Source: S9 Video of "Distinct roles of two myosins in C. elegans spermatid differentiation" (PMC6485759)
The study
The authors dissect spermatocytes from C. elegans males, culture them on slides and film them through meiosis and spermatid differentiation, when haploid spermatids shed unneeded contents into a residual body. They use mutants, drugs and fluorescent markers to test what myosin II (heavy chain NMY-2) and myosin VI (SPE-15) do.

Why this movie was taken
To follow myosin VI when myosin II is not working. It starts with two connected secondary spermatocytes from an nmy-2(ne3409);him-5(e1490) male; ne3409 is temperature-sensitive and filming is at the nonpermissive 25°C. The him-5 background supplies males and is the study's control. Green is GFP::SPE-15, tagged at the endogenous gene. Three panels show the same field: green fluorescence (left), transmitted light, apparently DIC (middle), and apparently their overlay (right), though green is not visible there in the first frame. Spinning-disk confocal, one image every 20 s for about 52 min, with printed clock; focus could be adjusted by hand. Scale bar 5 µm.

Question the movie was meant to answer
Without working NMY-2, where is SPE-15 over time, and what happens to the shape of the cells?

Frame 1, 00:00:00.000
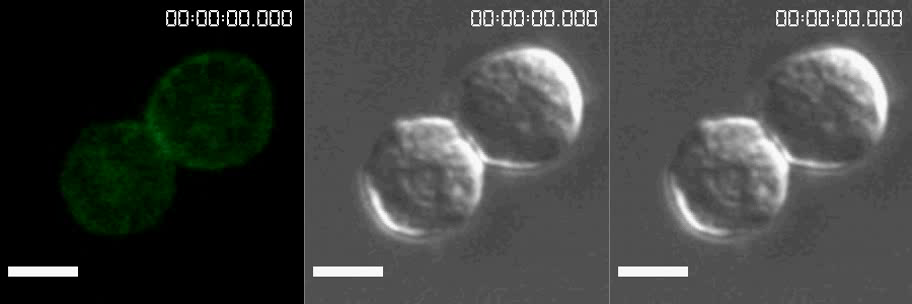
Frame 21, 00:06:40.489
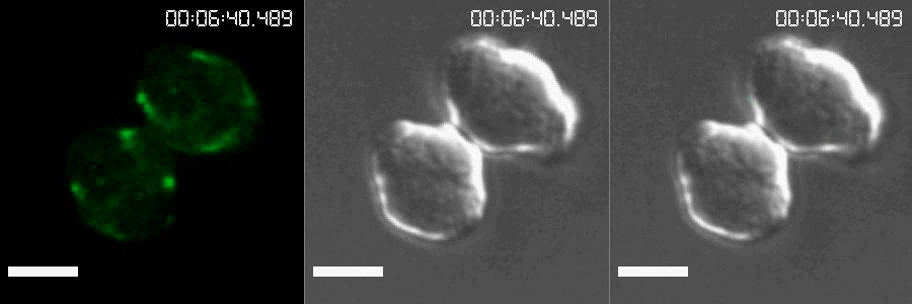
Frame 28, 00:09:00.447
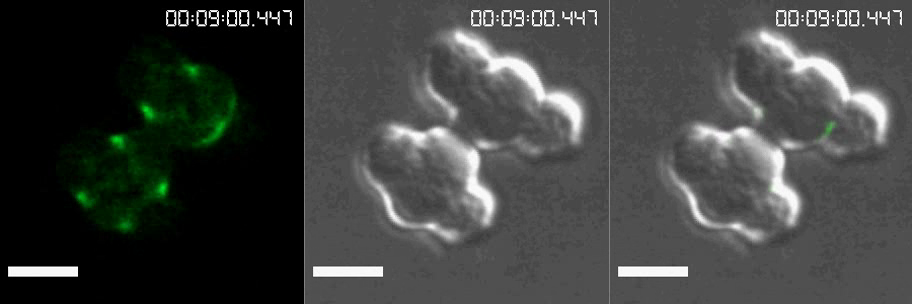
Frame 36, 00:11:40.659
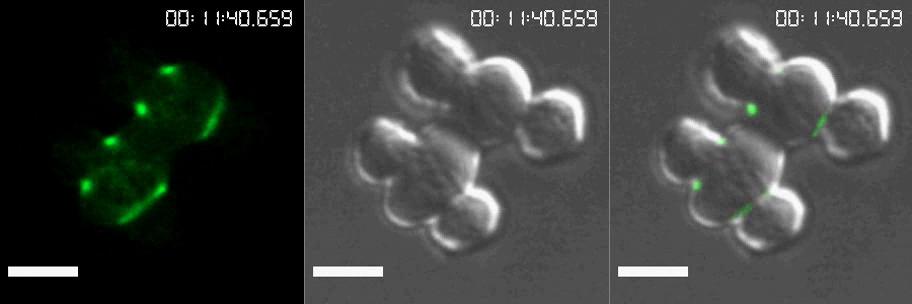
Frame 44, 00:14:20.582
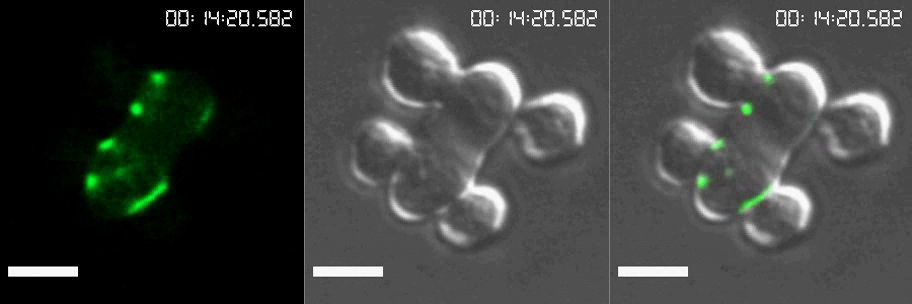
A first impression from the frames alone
SPE-15 foci appear on a nearly smooth cortex and then coincide with the bud boundaries. Seen: patches and foci appear from about 5:00 to 5:40, when outlines are only oval to angular. Definite notches follow at about 6:20 to 8:20, and the foci then sit at the notches. Inference: without normal NMY-2, SPE-15 with actin may mark or build four separate boundary rings directly from a uniform rim, bypassing the central furrow. This could be self-organised clustering or positioning by the anaphase spindle poles. Shape could also come first, with slight curvature recruiting SPE-15.

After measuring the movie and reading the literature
Myosin VI bands gather just before buds pinch
In one filmed pair of worm sperm-forming cells lacking working myosin II, myosin VI gathered into bright bands along a still nearly smooth edge, and at the four necks that could be measured, all in one cell, the edge dented about a minute later.

What could not be tested comes first. Only one film shows SPE-15 in nmy-2 cells, nothing in it perturbs a single focus, and I have no clean non-neck control. That the foci cause the dents is therefore not shown.

The paper's cells lack working myosin II, so sperm buds emerge from a rounded cell without a central furrow. The first reader noticed myosin VI (SPE-15) collecting in spots while the outline still looks smooth. The gathering is real in both cells: total green is steady and unsaturated, while its unevenness around the cortex more than doubles between frames 9 and 20. At four of four necks in the lower cell SPE-15 reaches half its rise 40-80 s before the indentation does. At the right neck fluorescence has tripled by frame 17, while the dent passes 100 nm only at frame 22.

Other measures are less kind. At a 25% threshold three of four necks keep the order. At the top neck faint concavity starts at frame 15, before green onset at 17, and the best lag is zero. In the upper cell the order was judged by eye. The lead is thus likely but small and criterion-dependent.

The spots are not simply built in place. Four bands travel along the cortex, one by 54 degrees, beside darkening poles; two others hardly move and two spots merge. This fits the authors' pole-to-boundary movement better than stationary clustering.

Necessity of SPE-15 comes from the paper's genetics: in the double mutant chromosomes separate but bud notches do not form, in the one movie I opened and in the figures. Shape feedback and spindle cues remain open; chromatin lies under future buds in one other nmy-2 film.

In him-5 film S8 the furrow appears at about frames 24-26 and strong bands at 36-38, on formed lobes; S14 looks the same by eye. Without myosin II the bands form without that earlier shape.

The source paper contains most of this. It reports SPE-15 movement concomitant with budding, prints this film in Fig 2G, and models furrow-free budding in Fig 7A. A review and a later SPE-15 study add nothing on timing in the passages read. What is left as new is a short temporal lead, measured at four sites in one cell.

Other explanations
1. Shape first, or together (weak curvature recruits SPE-15). For: top neck concave above zero at frame 15; top and right edges flatter than the about -100 nm of a circle before foci; cells oval by frame 13. Against: right neck not dented when green has tripled; the double mutant forms no notches. Sole cause 0.12; feedback contribution 0.35. Test needed: 3D curvature; not available.
2. Self-organised clustering in place. For: two bands barely move, two upper spots merge. Against: four bands travel and poles clear. 0.15 as main mechanism. Test needed: single-focus tracking in 3D; not available.
3. Spindle or aster positioning as upstream cue. For: in S11 (1 nmy-2 movie, no SPE-15 label) separated chromatin lies under budding sites; the authors suggest the anaphase spindle may direct the NMY-2 ring. No spindle label in S9. Compatible with the best explanation; 0.5, untested.
4. Focus, display or projection artefact. Against: flat mean, unsaturated onset, persistent foci in 2 of 2 cells. 0.03 for the clustering itself; for the short lead, threshold and focal-plane differences remain a real concern, 0.25.

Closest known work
Nearest: PMC6485759 (source, opened). Same phenomenon, movement and necessity; it calls movement and budding concomitant. Left as new: only a 40-80 s half-rise lead at 4 necks of 1 cell. PMC8021524 (review, opened): restates the source, no timing in the passages read. PMC11040104 (opened): motor properties and gonad expression, no clustering timing found. PMC8714119 (abstract opening only): sea urchin rings start as myosin II clusters; same idea, different myosin. PMC9799973 (abstract opening only): aster-dependent polar depletion of ECT-2 in worm embryos; similar clearing, different protein.

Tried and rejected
A check failed (import). DIC mask too loose. Radial DIC edge gave blanks; only its green data, scale and ridge positions are used. Maximum depth near the focus is biased upward, so repeated with means. Upper-top automatic depth missed a visible notch. The non-neck control (230 deg) was contaminated by neighbouring necks; a clean one was not obtained. Green-contour concavity may lag because bright foci push the contour outward. In-place formation of all foci was rejected because four bands travel.

